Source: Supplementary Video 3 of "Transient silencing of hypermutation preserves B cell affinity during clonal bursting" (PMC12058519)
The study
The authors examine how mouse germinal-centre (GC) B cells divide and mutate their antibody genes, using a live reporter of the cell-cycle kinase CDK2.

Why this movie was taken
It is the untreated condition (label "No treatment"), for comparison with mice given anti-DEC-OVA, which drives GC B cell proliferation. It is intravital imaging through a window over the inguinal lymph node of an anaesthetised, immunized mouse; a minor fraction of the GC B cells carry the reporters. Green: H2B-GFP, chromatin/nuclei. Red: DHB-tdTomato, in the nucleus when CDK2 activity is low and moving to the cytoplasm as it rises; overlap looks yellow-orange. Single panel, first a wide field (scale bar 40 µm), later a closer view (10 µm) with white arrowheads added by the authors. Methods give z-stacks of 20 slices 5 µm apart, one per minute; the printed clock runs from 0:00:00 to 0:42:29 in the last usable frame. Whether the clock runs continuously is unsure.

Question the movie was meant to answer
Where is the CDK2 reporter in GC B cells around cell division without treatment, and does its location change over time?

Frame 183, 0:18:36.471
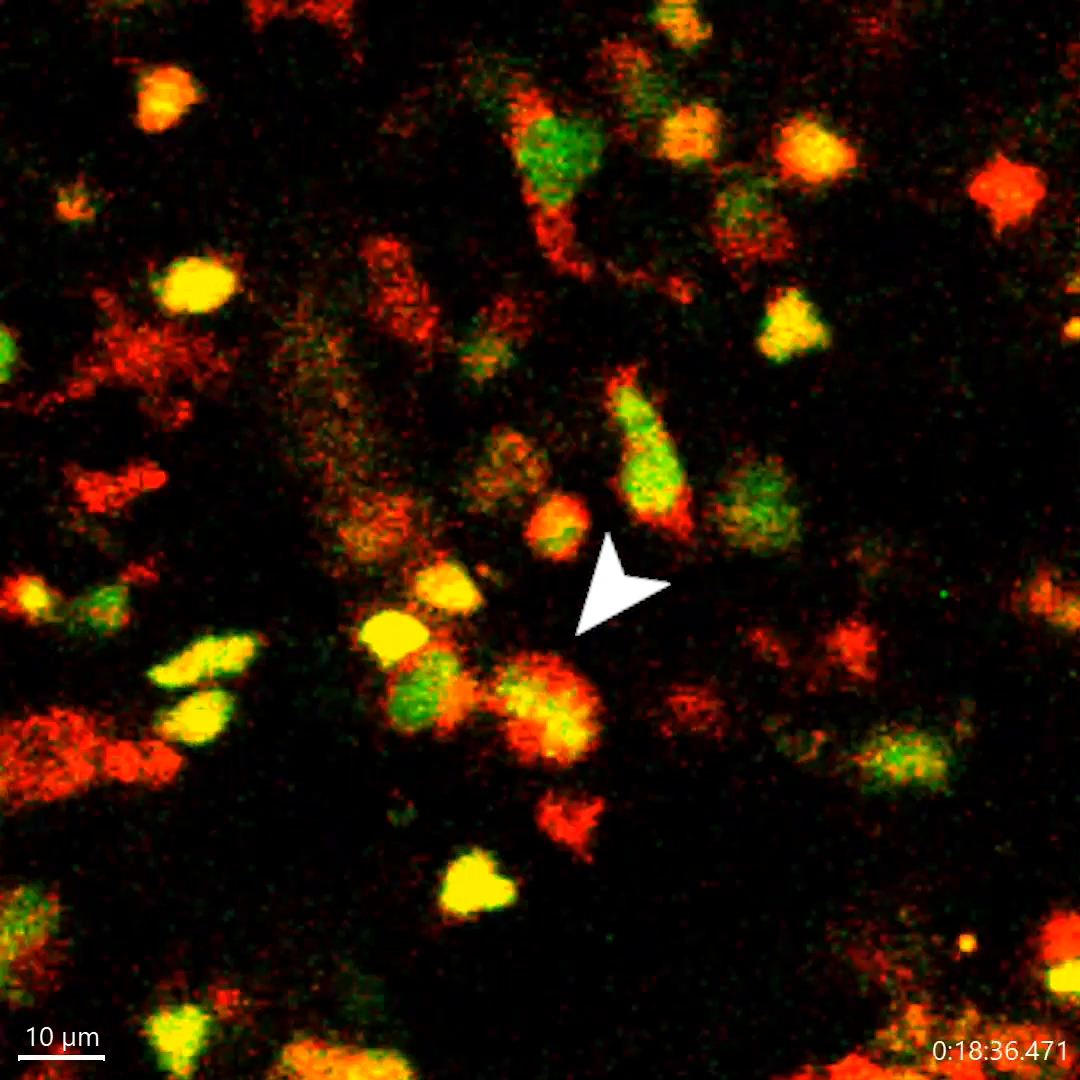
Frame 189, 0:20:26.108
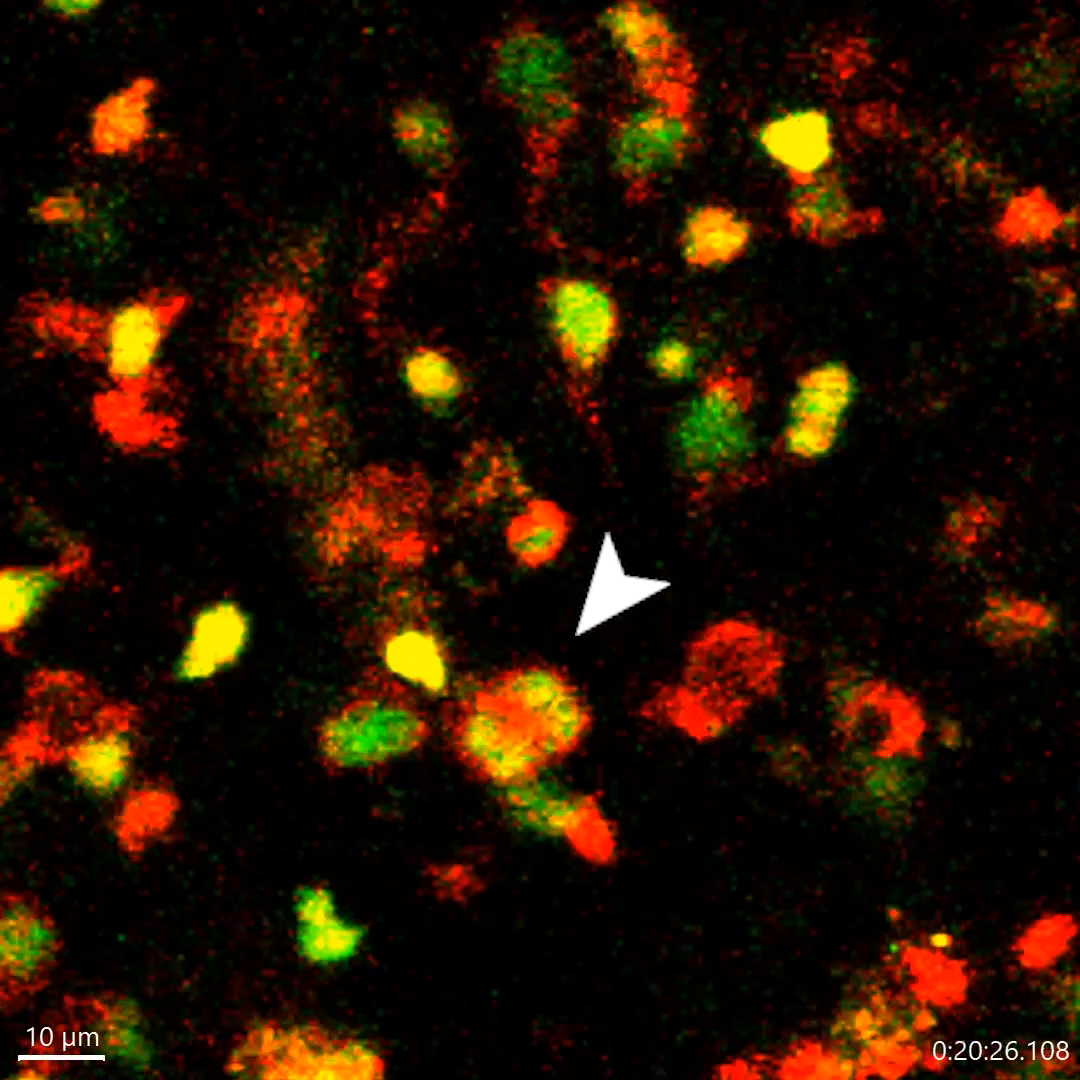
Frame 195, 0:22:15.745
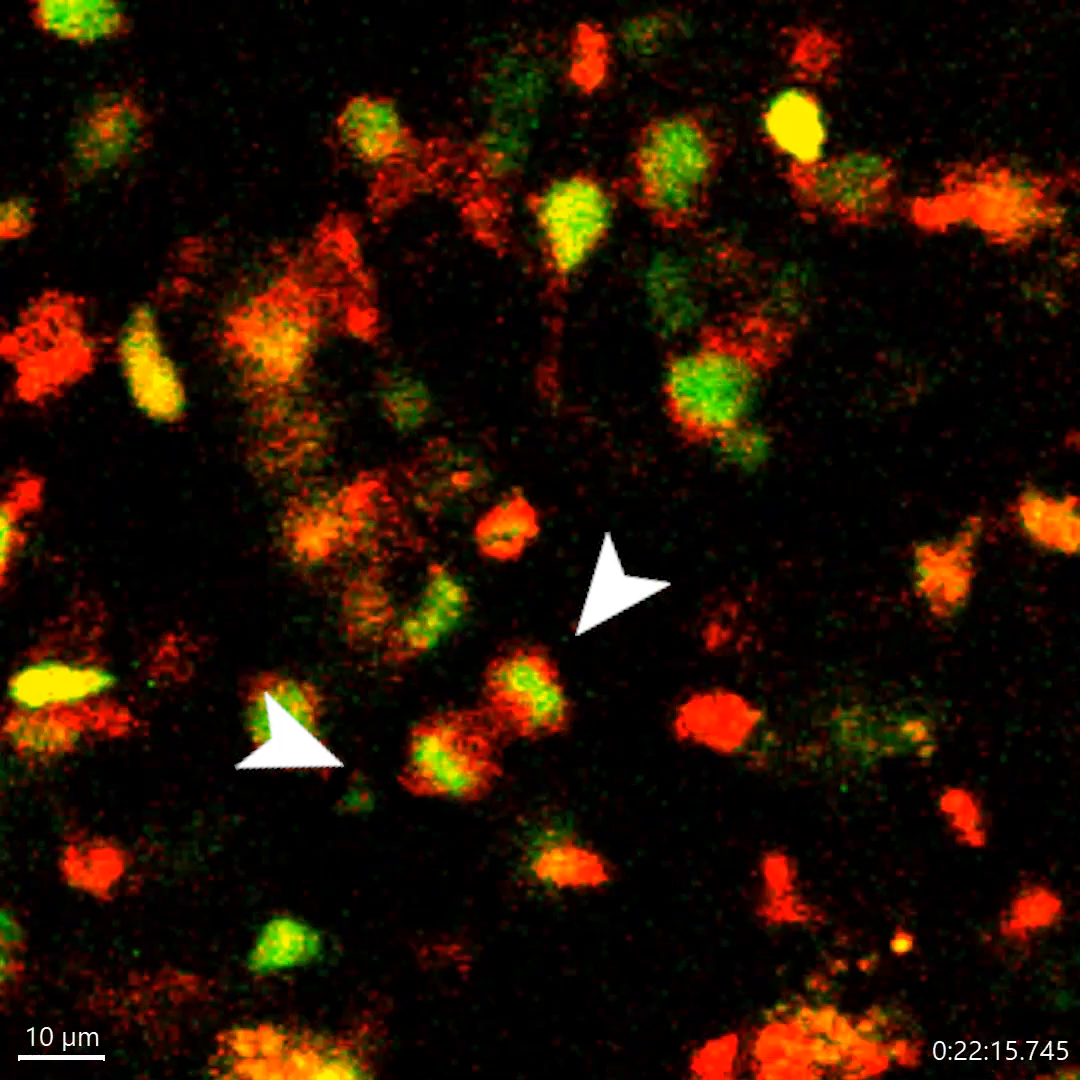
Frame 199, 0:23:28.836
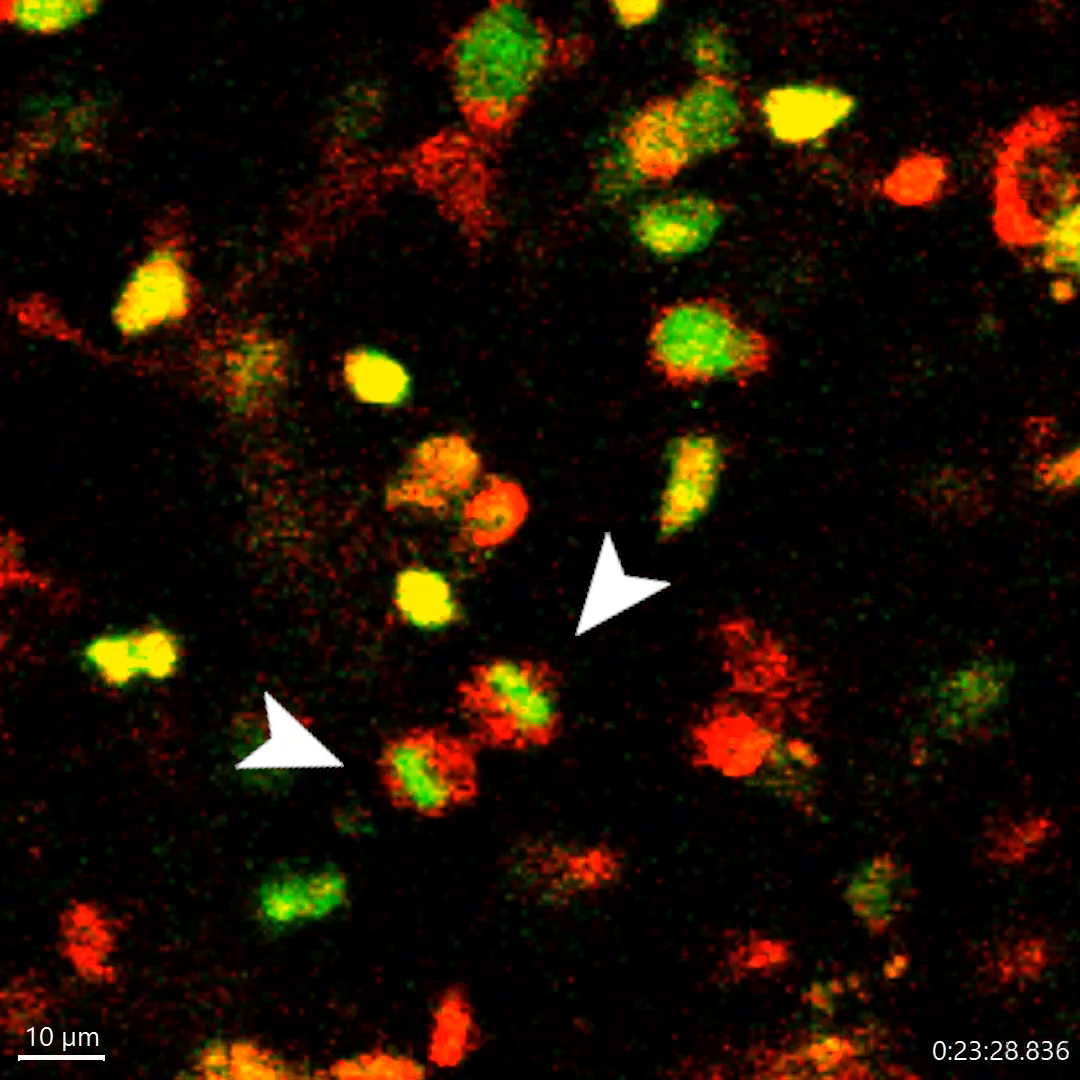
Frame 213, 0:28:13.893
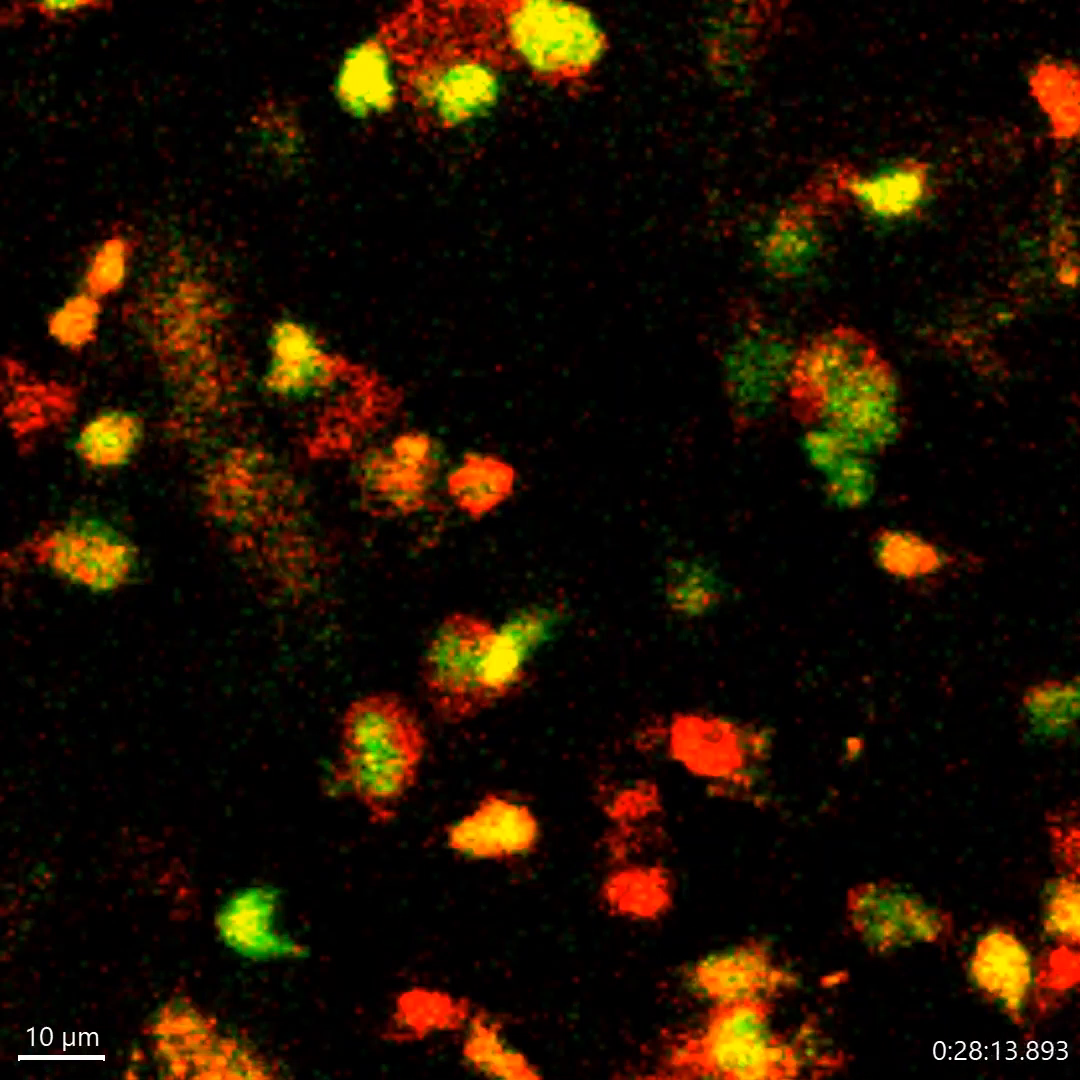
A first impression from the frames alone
Possible engulfment of a compact GC cell by a granular, macrophage-like body. Seen: a small round DHB-rich body holding a narrow H2B stripe sits beside a mottled body. They touch from about 22:52 to 30:25 with almost no movement relative to tissue. From 33:42 a single mottled body about 15-18 µm across occupies the site, with a brighter DHB-rich lobe, and this persists to 42:29. The notes do not describe it. Known: tingible-body macrophages clear dying GC B cells. Inference: the compact body may be a dying cell being taken up. Overlap in depth, or two B cells in prolonged contact, would look similar.

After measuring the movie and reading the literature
One B cell loses green, joins speckled body
In one living mouse lymph node, a single compact B cell lost more than half of its green chromatin signal in about five minutes while staying red, and some twelve minutes later merged in the image with a larger speckled body, which could mean that a scavenger cell engulfed it, but no scavenger or death marker was used.

Germinal centres kill many of their B cells, and macrophages clear the remains. The first reader suspected such an event beside the dividing cell. This report concerns one cell in one movie. The tests that would settle it, z-sections and markers for macrophage, death and pH, cannot be run on this file, and the search for a second case found none (0 of 2 tracks in the treated movie).

What is seen differs from the first description. The compact body was not red at first: followed back to about 4 min it is a bright yellow cell, with H2B-GFP and nuclear DHB together, of ordinary size for a compact yellow cell. At 10:14 a dim halo lies around it, and from then it is round. Between 15:43 and 20:26 its green core falls from about 210 to 87 while red stays near saturation; G/R goes from 0.85 to 0.38. In unsaturated pixels red is constant at about 170 while green halves. The field median ratio does not fall. Bleaching and display are therefore poor explanations.

Contact was overstated. The bodies abut at 22:52-24:42, show a dark gap at 28:14-31:31, become one object at 32:37, and the bright lobe then breaks up. Arrest relative to tissue could not be measured.

The cause is inference. EGFP loss with persistence of an acid-resistant red protein is used deliberately to report phagosome acidification, and the timing is compatible with corpse handling in flies. I put uptake of a dying B cell by a phagocyte at about 55%. Several results speak against it: green falls about 12 min before the visible merger and stops at about 40%; the end colour is common (62 of 284 bright red/orange detections); the mottled body in the treated movie is redder than this one; and the comparison with other yellow cells is weak, because they were chosen for being green. Chromatin loss in a dying cell before uptake is the main rival, about 25%.

The source paper's text mentions neither death nor macrophages under the words searched, and Fig. 3l-m and Extended Data Fig. 6 do not show the event. Clearance of GC B cells is well known. The nearest paper opened saw capture of fragments and reports that whole-cell engulfment was not observed, though not excluded. What is left as new is a single candidate for whole-cell uptake. The raw z-stack from 8 to 36 min is the first test; labelled macrophages with the same reporter is the second.

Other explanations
(1) Cell-autonomous death with H2B-GFP release, degradation or acidification before any uptake, followed by late uptake or overlap: about 25%. For: GFP loss precedes the visible merger; residual green stripe could be condensed chromatin. Against: halo at 10:14; stable residual GFP. Untested: no death reporter.
(2) Two cells overlapping or touching, the mottled one a large B cell, with the colour change unrelated: about 13%. For: 5 µm z-spacing, unknown rendering, gap at 213-219. Against: does not explain selective GFP loss or the loss of the recognisable compact lobe.
(3) Tracking swap between a yellow and a red cell: about 4%. Against: isolated body and gradual intermediate colours over several stacks.
(4) Bleaching, scattering or clipping: about 3%. Against: field median ratio does not fall, and unsaturated pixels show the same trend.
(5) A normal CDK2 reporter shift moves DHB, and should not lower H2B-GFP.

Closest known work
Nearest: PMC7614509 (opened). Intravital imaging of GCs with labelled macrophages: stationary tingible-body macrophages capture GC B-cell fragments. Same: clearance of GC B cells as the inferred process. Differs: they say they did not observe engulfment of whole dying cells but cannot exclude it. What is left as new: one candidate of whole-cell size (28-38 µm²; other yellow detections median 37, 10-90% 26-69) with a two-colour time course, without a macrophage label.
PMC11024195 (opened): epHero, mCherry-eGFP, same optical logic; not GC.
PMC7612538 (opened): CharON in fly embryos, timing of uptake and acidification; different organism and sensor.
PMC6162340 (abstract only): apoptosis of GC B cells preferentially in late G1 after damaging mutation; the abstract does not describe engulfment.
PMC2276033 (abstract only): tingible-body macrophages in GC regulation.

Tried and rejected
Drift-corrected motility: too few reliable votes to claim arrest. Matching the event in the wide view: not identified. Automated search for more switches: it recovers the known case, but few bright-yellow tracks survive (4 and 2), so no rate can be given. Mottled part at 213-219: the mask split at the gap, which itself shows separation. Video 4 mottled body: the first sampled frame gave a failed mask (446 px), and the centre wanders by up to about 9 µm without drift correction, so 'stationary' is only approximate. Video 1 as a macrophage-free death control: mostly greyscale DHB, no G/R possible. Other-yellow-cell control: selected on green, hence weak.

